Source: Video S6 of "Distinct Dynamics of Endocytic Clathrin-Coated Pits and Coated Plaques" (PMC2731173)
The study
The authors film fluorescently tagged clathrin and partner proteins at the surfaces of living cultured mammalian cells, following how individual clathrin structures form and disappear, and test whether the actin cytoskeleton plays a part.

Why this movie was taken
It is the actin-depolymerisation experiment. A Swiss 3T3 mouse fibroblast stably expressing clathrin light chain a fused to DsRed (LCa-DsRed; shown in grey, bright spots are clathrin assemblies) is imaged by spinning disk confocal microscopy, 100-ms exposure, one frame every 10 s. The related figure indicates the adherent (coverslip-side) surface. Some mobile spots in such cells can be clathrin on endosomes. Latrunculin A (5 µM), which depolymerises actin filaments, is added at 540 s (00:09:00 on the printed clock); the clock runs from 00:00:00 to 00:49:50. A blue bar under the clock in the last frame probably marks drug presence, but this is not stated. Single panel; no scale bar seen.

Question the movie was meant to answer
Does latrunculin A change the appearance, persistence, movement or disappearance of clathrin structures, and are all structures affected alike?

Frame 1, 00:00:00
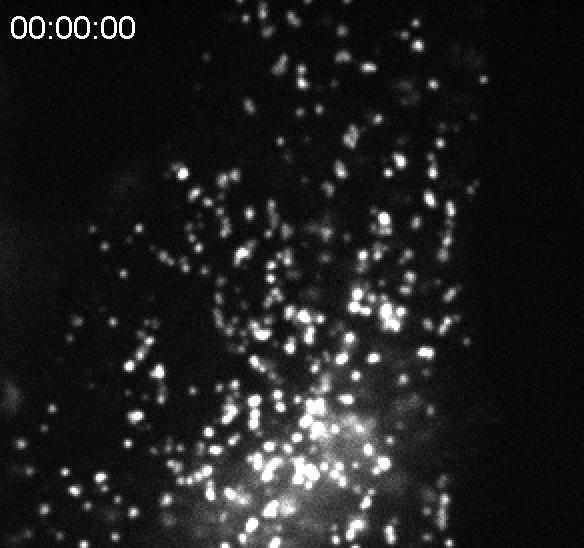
The plasma membrane of this fibroblast, probably at its coverslip-facing surface, carries many clathrin assemblies at once, each reported by LCa-DsRed built into its lattice. From other work, adaptors such as AP-2 bind PI(4,5)P2 and cargo and recruit clathrin triskelia. The lattice curves into a pit, dynamin cuts the neck, and Hsc70 with auxilin strips the coat, so a canonical pit typically appears and vanishes within about a minute or two. Many adherent cells also form plaques, larger, flatter and longer-lived clathrin arrays on the attached surface, whose inward movement is thought to need actin. Latrunculin A sequesters actin monomers, so filaments that turn over are lost, which will test which assemblies depend on them.

Nine minutes before the drug, the population is already mixed: small, dim, isolated spots lie alongside much brighter patches and short rows, densest in the thicker-looking part of the cell. The dim spots fit single pits, and the bright patches could be plaques or several pits too close to resolve. The diffuse glow there is probably out-of-focus clathrin, perhaps on the trans-Golgi network and endosomes. A single frame cannot separate these classes; lifetime and mobility will have to.

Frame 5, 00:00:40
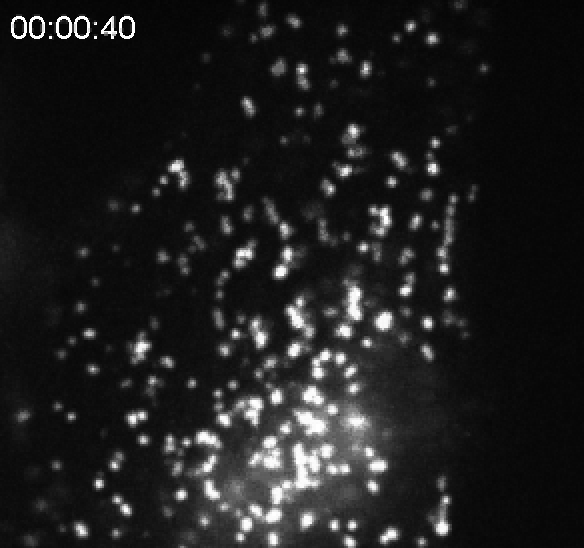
Before any drug, the fibroblast's clathrin is already being rearranged: within 40 s many bright patches change outline, split into separate spots or draw together. In the crowded, thicker part of the cell, spots regroup into a ring-like arrangement, and a loose cluster nearby condenses into a compact patch. This favours the earlier alternative that many patches are groups of several assemblies rather than single rigid plaques. Shifting membrane, exchange of neighbouring pits or clathrin-bearing endosomes passing close by could each contribute, and 10-s sampling cannot assign all these moves.

Not everything is equally restless. The rows along the cell's lateral margin keep their general position while their spots redistribute, perhaps because that membrane is held by adhesions or cortical actin. In the thin region farthest from the crowded zone, more than half of the spots still sit where they started. On the side opposite the marginal rows, only about one in six does, which fits coat turnover, lateral movement or both. Overall abundance looks similar, so this busy mixture is the baseline against which latrunculin must be judged.

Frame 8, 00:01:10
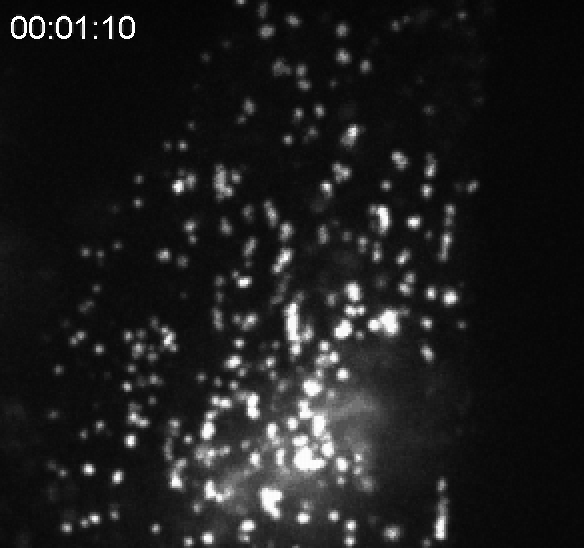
The fibroblast's clathrin now separates into slower and faster populations, still with actin intact. In the thin region farthest from the crowded zone, many spots hold nearly the same place through all 30 s. Such assemblies are probably tethered to the membrane as coated pits or plaques, though 30 s is too short to tell which. A few others near that edge fade or vanish, as expected if coats are shed after budding, though leaving the focal plane would look the same.

Near the crowded zone, one patch becomes a straight bar within 10 s and then keeps that form, while a neighbouring elongated patch breaks into separate spots. A lattice is unlikely to assemble or dismantle that much clathrin so quickly, so regrouping of existing structures is the better guess, perhaps including mobile endosomes. The diffuse glow beside them becomes streaked, perhaps as out-of-focus clathrin-bearing membranes shift. The marginal rows persist, although the longer one shortens.

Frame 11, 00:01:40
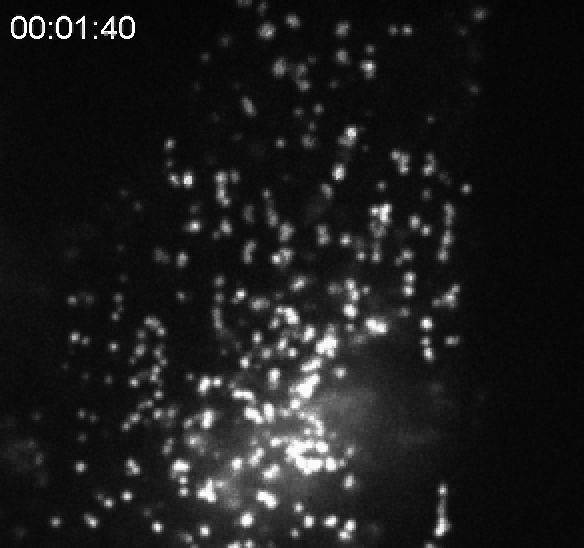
The fibroblast's densely packed clathrin keeps reshuffling, and its most plaque-like bar proves short-lived. Near the crowded zone, the straight bar survives another 10 s, then bends and breaks into a loose cluster of spots by 00:01:30. That weakens the case for one rigid lattice and supports regrouping, though several pits disassembling there cannot be excluded. Beside the diffuse glow, separate spots meanwhile draw into a slanted row within 10–20 s, and a compact bright patch deeper in opens into a ring-like group. Such speed suggests clathrin on mobile endosomes, probably carried along microtubules or actin, more than new coat assembly.

Elsewhere, the clathrin assemblies are better anchored. Both marginal rows and a faint column of spots away from that margin keep their positions in every frame, as do many spots in the thin periphery. These persistent assemblies, more than the restless clusters, will make a clear test of whether losing actin changes clathrin lifetime.

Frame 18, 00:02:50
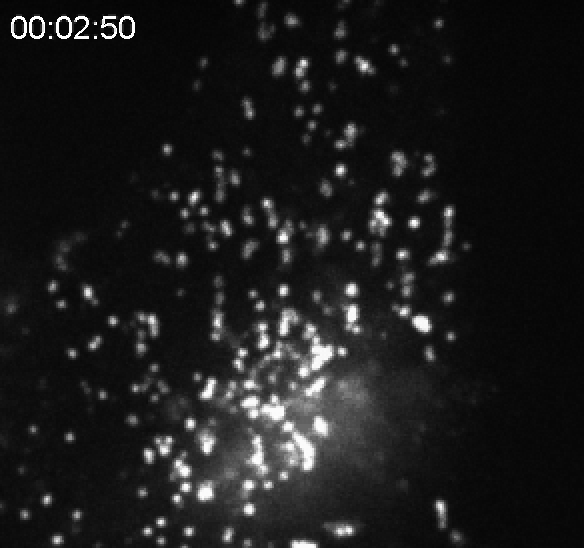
Actin is still intact, and the fibroblast's clathrin keeps regrouping at high speed in the crowded zone. By 00:01:50 several patches have joined into a curved chain, which is breaking up by 00:02:00 and is mostly separate spots by 00:02:20. By 00:02:50 a new short, curved row has formed deeper in. Joining and separating within 10–30 s again looks more like mobile endosomes or shifting membrane than lattice growth, though unresolved pit turnover may add to it.

Anchored assemblies outlast this traffic. The upper marginal row and the faint column keep their places, and several spots in the thin periphery remain recognisable for the full 70 s. The upper row has now lasted nearly three minutes, beyond a typical single pit. It could hold plaques, or mark sites where pits form repeatedly; exchange of spots within it would favour the second.

Anchoring is not absolute, however: the lower marginal row, steady earlier, shortens to a small rod with a separate spot beside it. Such baseline losses must not later be credited to latrunculin.

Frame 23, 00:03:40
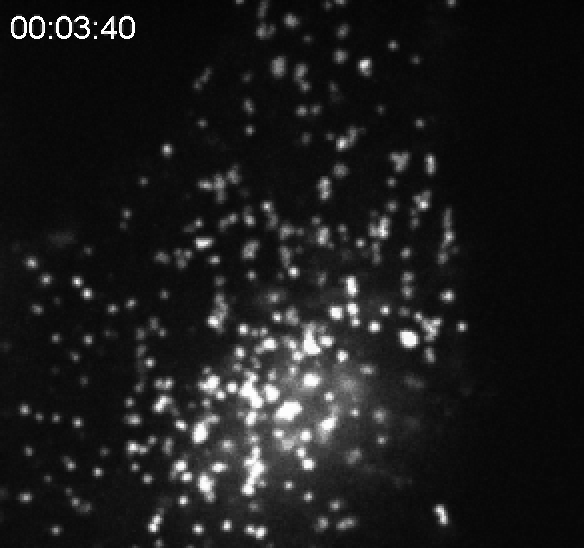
The fibroblast is carrying its whole crowded zone, with the diffuse glow, past the tethered clathrin at its surface. In 50 s the zone advances by about a quarter of the upper marginal row's length, from the level of the lower row toward that of the upper one, while the rows and anchored spots stay put. Spots and glow moving together suggest juxtanuclear endosomes and Golgi membranes shifting with the cell body, so some rapid regrouping there is probably passing endosomal clathrin.

Within the zone, several spots draw into an angular patch by 00:03:00, which stays joined through 00:03:30 and then breaks into compact patches. Near the upper marginal row, a very bright patch appears within the last 10 s, faster than a lattice would normally grow, so a clathrin-bearing endosome probably arrived.

On the side opposite the marginal rows, small separate spots become more numerous, and few match their starting positions. New pits probably account for some, but endosomes entering the focal plane would look similar. One isolated spot nearer the middle of the cell keeps its place, as an anchored pit or plaque would. The upper row and faint column persist, their spots redistributing. The lower rod holds steady, although its neighbouring spot is lost.

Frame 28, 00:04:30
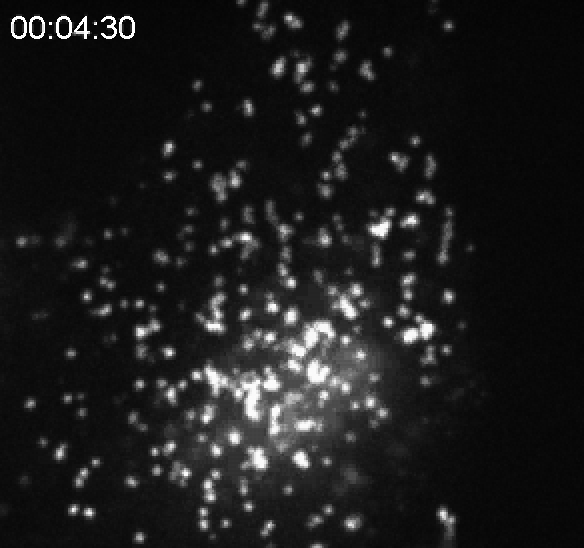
Clathrin content at fixed surface sites fluctuates while the crowded zone keeps travelling past them, advancing by about another quarter of the upper row's length in 50 s. Between the faint column and the upper marginal row, an existing patch stays in place and brightens by about a third up to 00:04:10, then wavers. Because this only restores the brightness it had at about 00:03:10, exchange of triskelia or of neighbouring spots fits better than steady coat growth. The very bright patch that appeared just before 00:03:40 also stays nearby for 50 s, dimming and spreading at 00:04:00 before becoming compact again. If it is an endosome, as guessed earlier, it has paused there; a cluster of surface assemblies now looks equally plausible.

In the crowded zone, spots draw into a thick bar by 00:04:10 that lasts at least 20 s, while a nearby large patch breaks into short bands.

The upper row and faint column persist with shifting spots, and the lower rod gains a faint extension. On the side opposite the marginal rows, few small spots match their starting positions, so turnover or movement there remains brisk, while about half of those in the far thin region hold.

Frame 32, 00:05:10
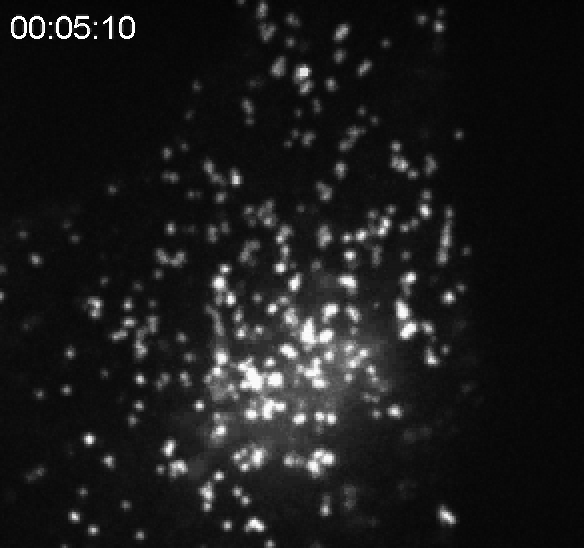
The fibroblast, still untreated, disperses the clathrin that had gathered at one fixed site. Between the faint column and the upper marginal row, the patch loses clathrin steadily from 00:04:40 and lies as separate spots by 00:05:10, with about 40% of its signal gone. Several assemblies gathering and separating fits this rise and fall better than one growing coat, though focus changes could contribute. In the crowded zone, the thick bar is likewise already broken up by 00:04:40.

Association can last longer elsewhere. The bright patch first seen near 00:03:40 remains in the same neighbourhood, but stretches into a short row, favouring a changing cluster over one paused endosome.

The upper marginal row has now outlasted five minutes, with the same ambiguity between plaques and repeated pit formation. Spots briefly extend the faint column toward the crowded zone at 00:05:00, while the lower rod loses its faint extension. Even in the restless thin periphery, one isolated spot holds its place throughout, so tethered and mobile assemblies coexist there.

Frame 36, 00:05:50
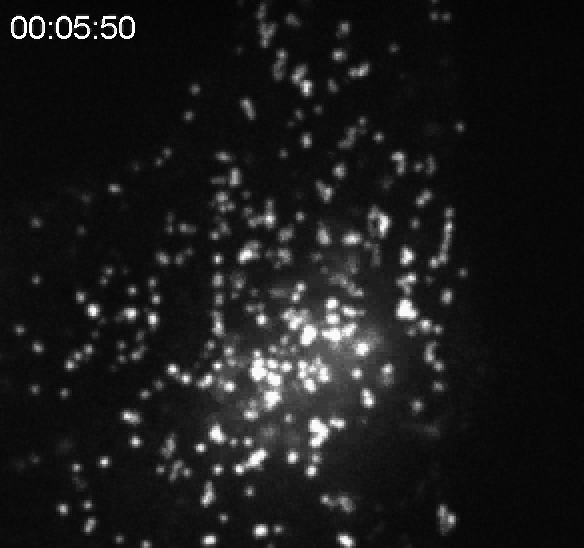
The clathrin assemblies beside the crowded zone stay confined to a narrow line even as the line itself reorganises. The faint column starts as a smooth streak with a bright spot at its end, is continuous at 00:05:20, breaks into segments at 00:05:30, and by 00:05:50 is a longer, beaded file of spots. Such linear order probably reflects an underlying guide, such as a membrane ridge, an actin bundle or a microtubule carrying clathrin-bearing endosomes. Latrunculin should help separate these, since it spares microtubules.

The crowded zone is not uniformly mobile. One bright patch at its centre holds its place in every frame, as a plaque or tethered pit cluster would, while neighbours regroup. Below it, spots join into a bar at 00:05:30 that bends and becomes compact by 00:05:50. Beside the upper marginal row, clathrin gathers into a hollow group, perhaps pits around bare membrane or clathrin patches on a large endosome. The upper row itself persists.

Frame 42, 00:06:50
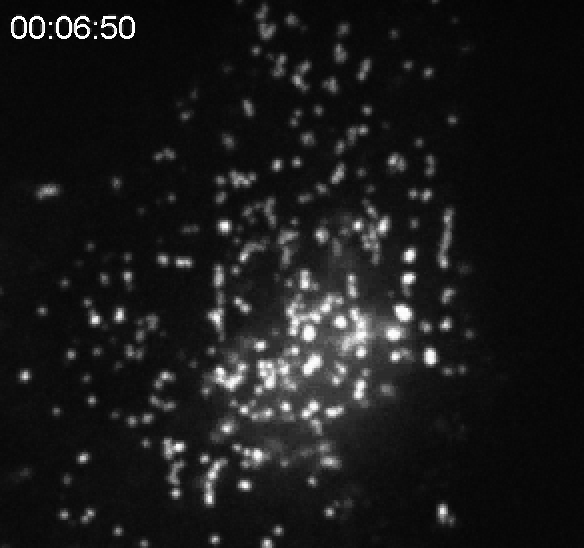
The fibroblast holds certain clathrin assemblies in place for a full minute while neighbours only tens of seconds away from dispersal pass around them, all with actin intact. In the crowded zone, the bright central patch again stays put in every frame. Just below it, spots draw into an elongated patch by 00:06:00, which then persists with small changes of shape, so it now resembles a plaque or tethered pit cluster more than passing endosomes.

Nearby linear groups are briefer. At 00:06:20 a file of spots stretches from the crowded zone toward the thin periphery, but by 00:06:30 it has broken into clumps. A slanted bar within the diffuse glow is clear at 00:06:40 and already rearranged at 00:06:50. Endosomes moving along cytoskeletal tracks could explain both, though individual spots cannot be followed.

The hollow group beside the upper marginal row opens into separate spots by 00:06:10, which favours a loose cluster over one large endosome. The faint column stays on its line, becoming more continuous by 00:06:50, so its guide probably persists while its clathrin redistributes.

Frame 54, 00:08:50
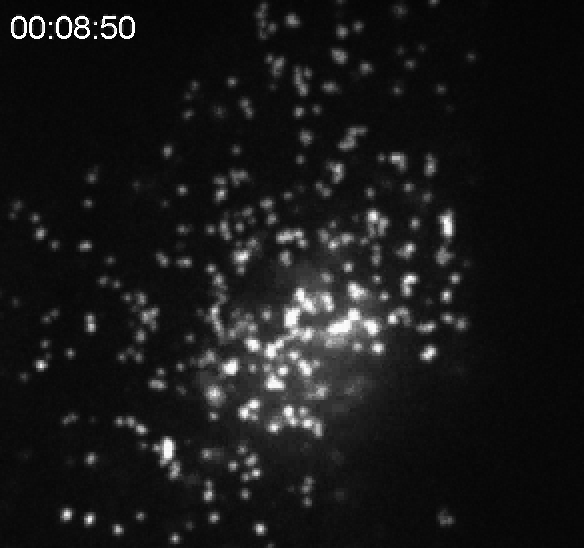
Just before latrunculin, the fibroblast is both keeping and losing clathrin assemblies with actin intact. One compact bright patch below the upper marginal row stays put in every frame for two minutes, as a plaque or tethered pit cluster could. The lower rod, the remnant of the lower marginal row, also holds its place until about 00:08:20, then loses about half its signal where it sits by 00:08:50. Coat disassembly or inward movement could explain that, though a focus change would look alike. A short rod at the opposite side of the cell breaks into a few small spots.

The crowded zone now advances only slowly past these fixed sites, and its clusters stay transient. The elongated patch I likened to a plaque is already gone by 00:07:10, and an oval of spots at 00:08:30 is dispersed by 00:08:50.

The faint column and upper row keep their lines while their clathrin redistributes; the row ends as a bright patch with a separate one below. Abundance remains broadly similar, so the drug's effect must exceed this local turnover.

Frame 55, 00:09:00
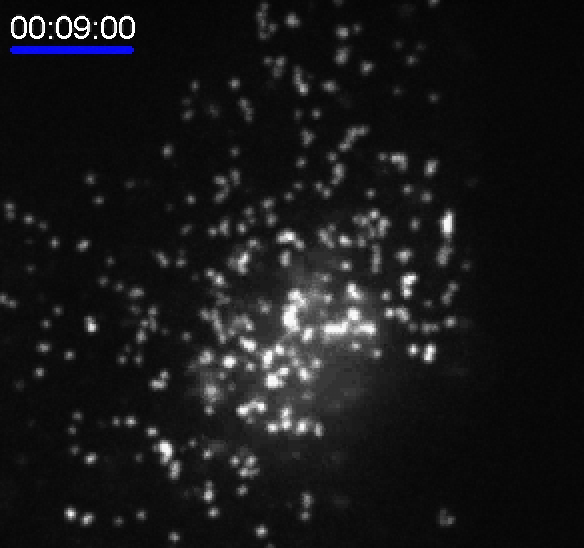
Latrunculin A now reaches the fibroblast, but its clathrin still behaves as in the untreated cell. The bar appearing under the clock at exactly 00:09:00 supports its reading as the drug marker. The drug must still enter, bind actin monomers and let existing filaments lose subunits, which in other cells takes tens of seconds to minutes, so no response is expected yet.

The changes within these 10 s match the baseline. In the crowded zone, a slanted file of spots breaks its link to the bright central patch, while neighbouring bright assemblies line up into a straighter row; regrouping this fast was common before the drug. The upper marginal row and the compact patch below it stay in place, the latter with a spot now beside it. Many small peripheral spots again fail to match, and abundance is similar. This frame is therefore best treated as the last baseline point.

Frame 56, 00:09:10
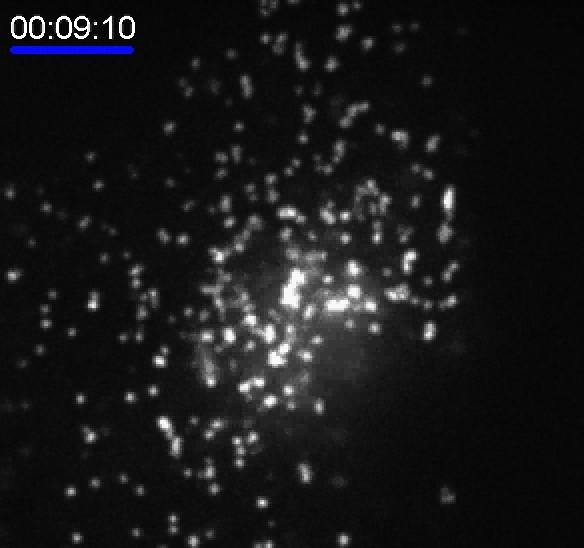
Ten seconds into latrunculin, the fibroblast keeps most of its clathrin assemblies in the same arrangement. Nearly all of them move together by one shared step, which is probably a stage shift from adding the drug rather than cell contraction. Relative to their neighbours, the upper marginal row, the bright patch near it and many isolated peripheral spots are unchanged, so these coats neither detach nor disassemble. The anchored assemblies had hardly shifted during the preceding nine minutes, so the earlier peripheral turnover was not produced by stage movement.

Local changes remain within the baseline. In the crowded zone, the central patch joins the spot above it, while the straight row beside it splits into a thick bar and a separate spot. Toward the thin periphery, a compact patch opens into a slanted file. The spot beside the compact patch below the marginal row is gone, by uncoating, movement or leaving focus. Actin is probably still largely filamentous, and no drug effect is distinguishable yet.

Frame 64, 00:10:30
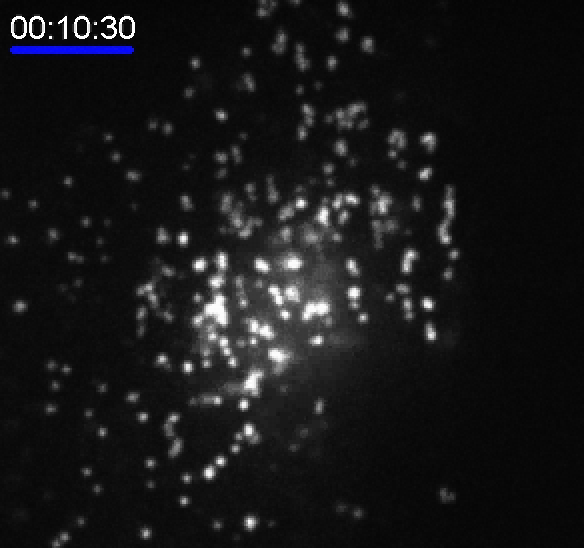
Ninety seconds into latrunculin, the fibroblast still moves and regroups its clathrin at about the pre-drug pace. In the crowded zone, the bright central patch splits, and by 00:10:00 spots ring the diffuse glow beside it; that ring opens within 20–30 s. Where the zone overlies the faint column, spots line up along the column by 00:10:00, then gather there into a dense patch by 00:10:30. Some actin may still be intact, or these movements may be carried by microtubules, which the drug spares.

Anchored assemblies survive as well. The upper marginal row remains and becomes a more continuous, wavy file, while the compact patch below it and the lower rod's dim remnant, isolated far from the crowded zone, hold their places. Attachment at these sites therefore has not failed, although actin loss may be incomplete.

The central patch has largely become separate spots, making a cluster likelier than one plaque. Because similar breakups preceded the drug, I would not credit this one to actin loss.

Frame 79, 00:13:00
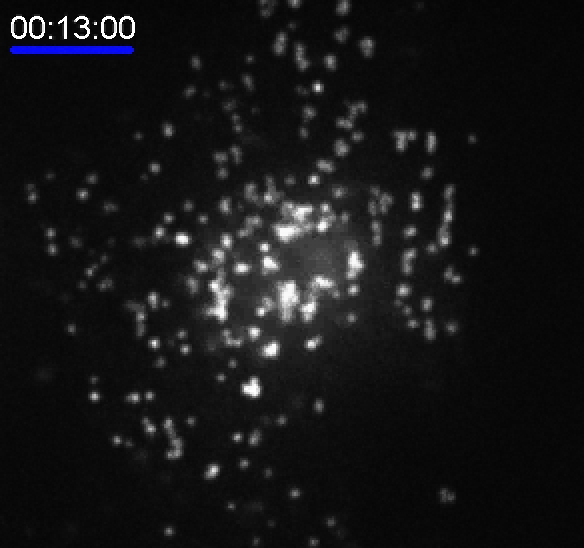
Four minutes into latrunculin, the fibroblast is carrying its crowded zone onward but shows fewer clathrin spots, about 15% fewer than at 00:10:30. Since numbers fell about as much over the whole nine minutes before the drug, this faster decline may be an early effect, though part is the zone leaving one region. The zone and its glow advance by more than half the upper row's length past the anchored coats, so loss of dynamic actin has not yet stopped that movement; if actin is substantially gone, microtubule motors could drive it. Around the glow, patches join and split between most samples.

Anchored assemblies neither detach nor dissolve. The dense patch becomes an irregular file along the faint column's line, and a bright patch at the zone's lower edge stays put, losing the spots trailing from it. The upper marginal row and isolated far assembly persist too. Two faint spots are present outside the row by about 00:12:10 and stay nearby, wandering slightly, as mobile endosomes or loosely held coats might.

On the side opposite the row, the outermost spots are sparser by 00:13:00. Fewer new pits or endosomes, edge retraction or a focus change could each do this.

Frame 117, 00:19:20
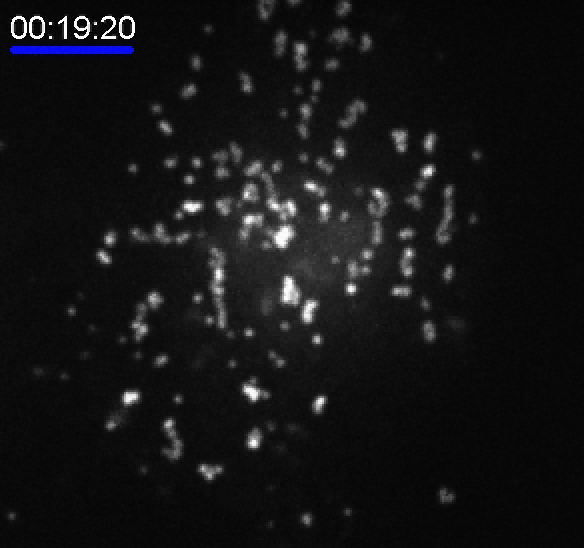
The fibroblast's clathrin is shifting from a crowded, changing population toward fewer, fixed assemblies, a change clearly beyond baseline and probably a result of actin loss. The pattern's similarity over one minute, about 0.3 before the drug, exceeds 0.5 in this interval, while spots become about 15% fewer again. The crowded zone advances more slowly and is nearly stationary by about 00:17:00. Two neighbouring bright patches there keep their places, and the irregular file straightens into a narrow line, so the faint column has survived as that line and probably does not need dynamic actin. The marginal row and isolated far assembly also persist.

This fits plaques that cannot be internalised without actin. In HeLa cells latrunculin likewise raised plaques and depleted pits (PMC5511353). Fewer small spots could mean pits finish without being replaced or endosomes leave the plane; bleaching is a poor explanation because fixed assemblies keep their brightness.

New coats still form. At about 00:14:10 two dim spots appear at fixed points outside the marginal row, where the earlier wandering pair has vanished, and one slowly brightens.

On the opposite side, the outermost spots largely vanish and held ones line inward-curving gaps, perhaps because the edge withdraws or only mobile clathrin left. Several patches toward that side's lower edge brighten, perhaps by continued recruitment.

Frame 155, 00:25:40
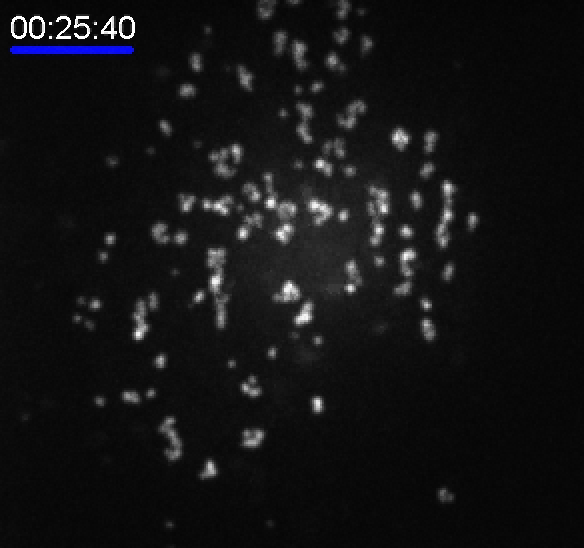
With actin probably depleted for many minutes, the fibroblast holds most large clathrin assemblies in place, so their persistence needs little actin. The narrow line, marginal row, isolated far assembly and curved file toward the lower edge are all recognisable after another six minutes. Their beads and lobes still change, which suggests triskelion exchange or new pits forming within fixed sites.

One of the two dim spots fixed outside the marginal row about triples in brightness where it sits, so clathrin recruitment probably continues at a site where no fixed coat was present before the drug. The other stays dim and is lost in the final minute after about eleven minutes, by internalisation, uncoating or leaving focus. A lifetime that long is unlike a typical pit.

Smaller, mobile clathrin also remains active. A file of spots forms beside the paired central patches at 00:23:30 and is gone by 00:24:40, as microtubule-borne endosomes might be. Small peripheral spots still come and go, so latrunculin appears to affect structures unequally.

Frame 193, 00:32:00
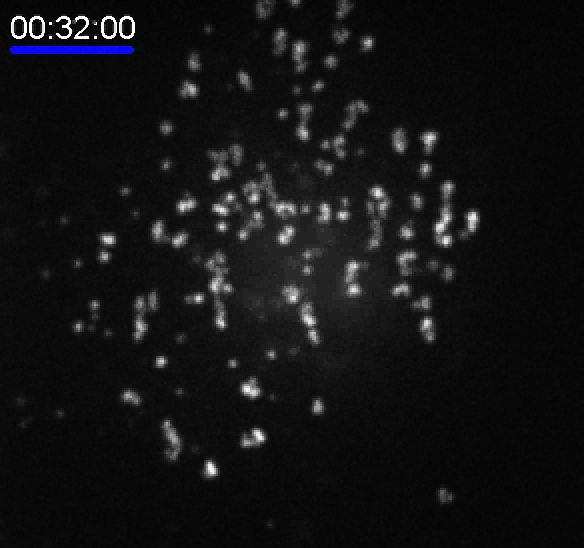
Twenty-three minutes into latrunculin, the fibroblast still adds and removes clathrin within assemblies whose positions barely change, so actin loss has not frozen coat exchange. The spot outside the marginal row keeps gaining clathrin overall and by 00:32:00 is an elongated patch with a small extension, probably from continued recruitment or new pits at that site. Just inside the row, a patch forms a bar at 00:27:50, is compact and bright through 00:29:50, then dims in place. A bright central-zone patch peaks at 00:26:40 and shrinks to separate spots, perhaps by local uncoating, pit departure or clustered endosomes dispersing.

The narrow line, marginal row and isolated far assembly persist while their beads change, fitting plaques or repeated pit formation.

Small dim spots still come and go on the side opposite the row, several beyond its outermost bright assemblies. Membrane probably remains there, so the earlier thinning of spots on that side need not mean that the edge withdrew; lost or dim pits and departed endosomes could account for much of it.

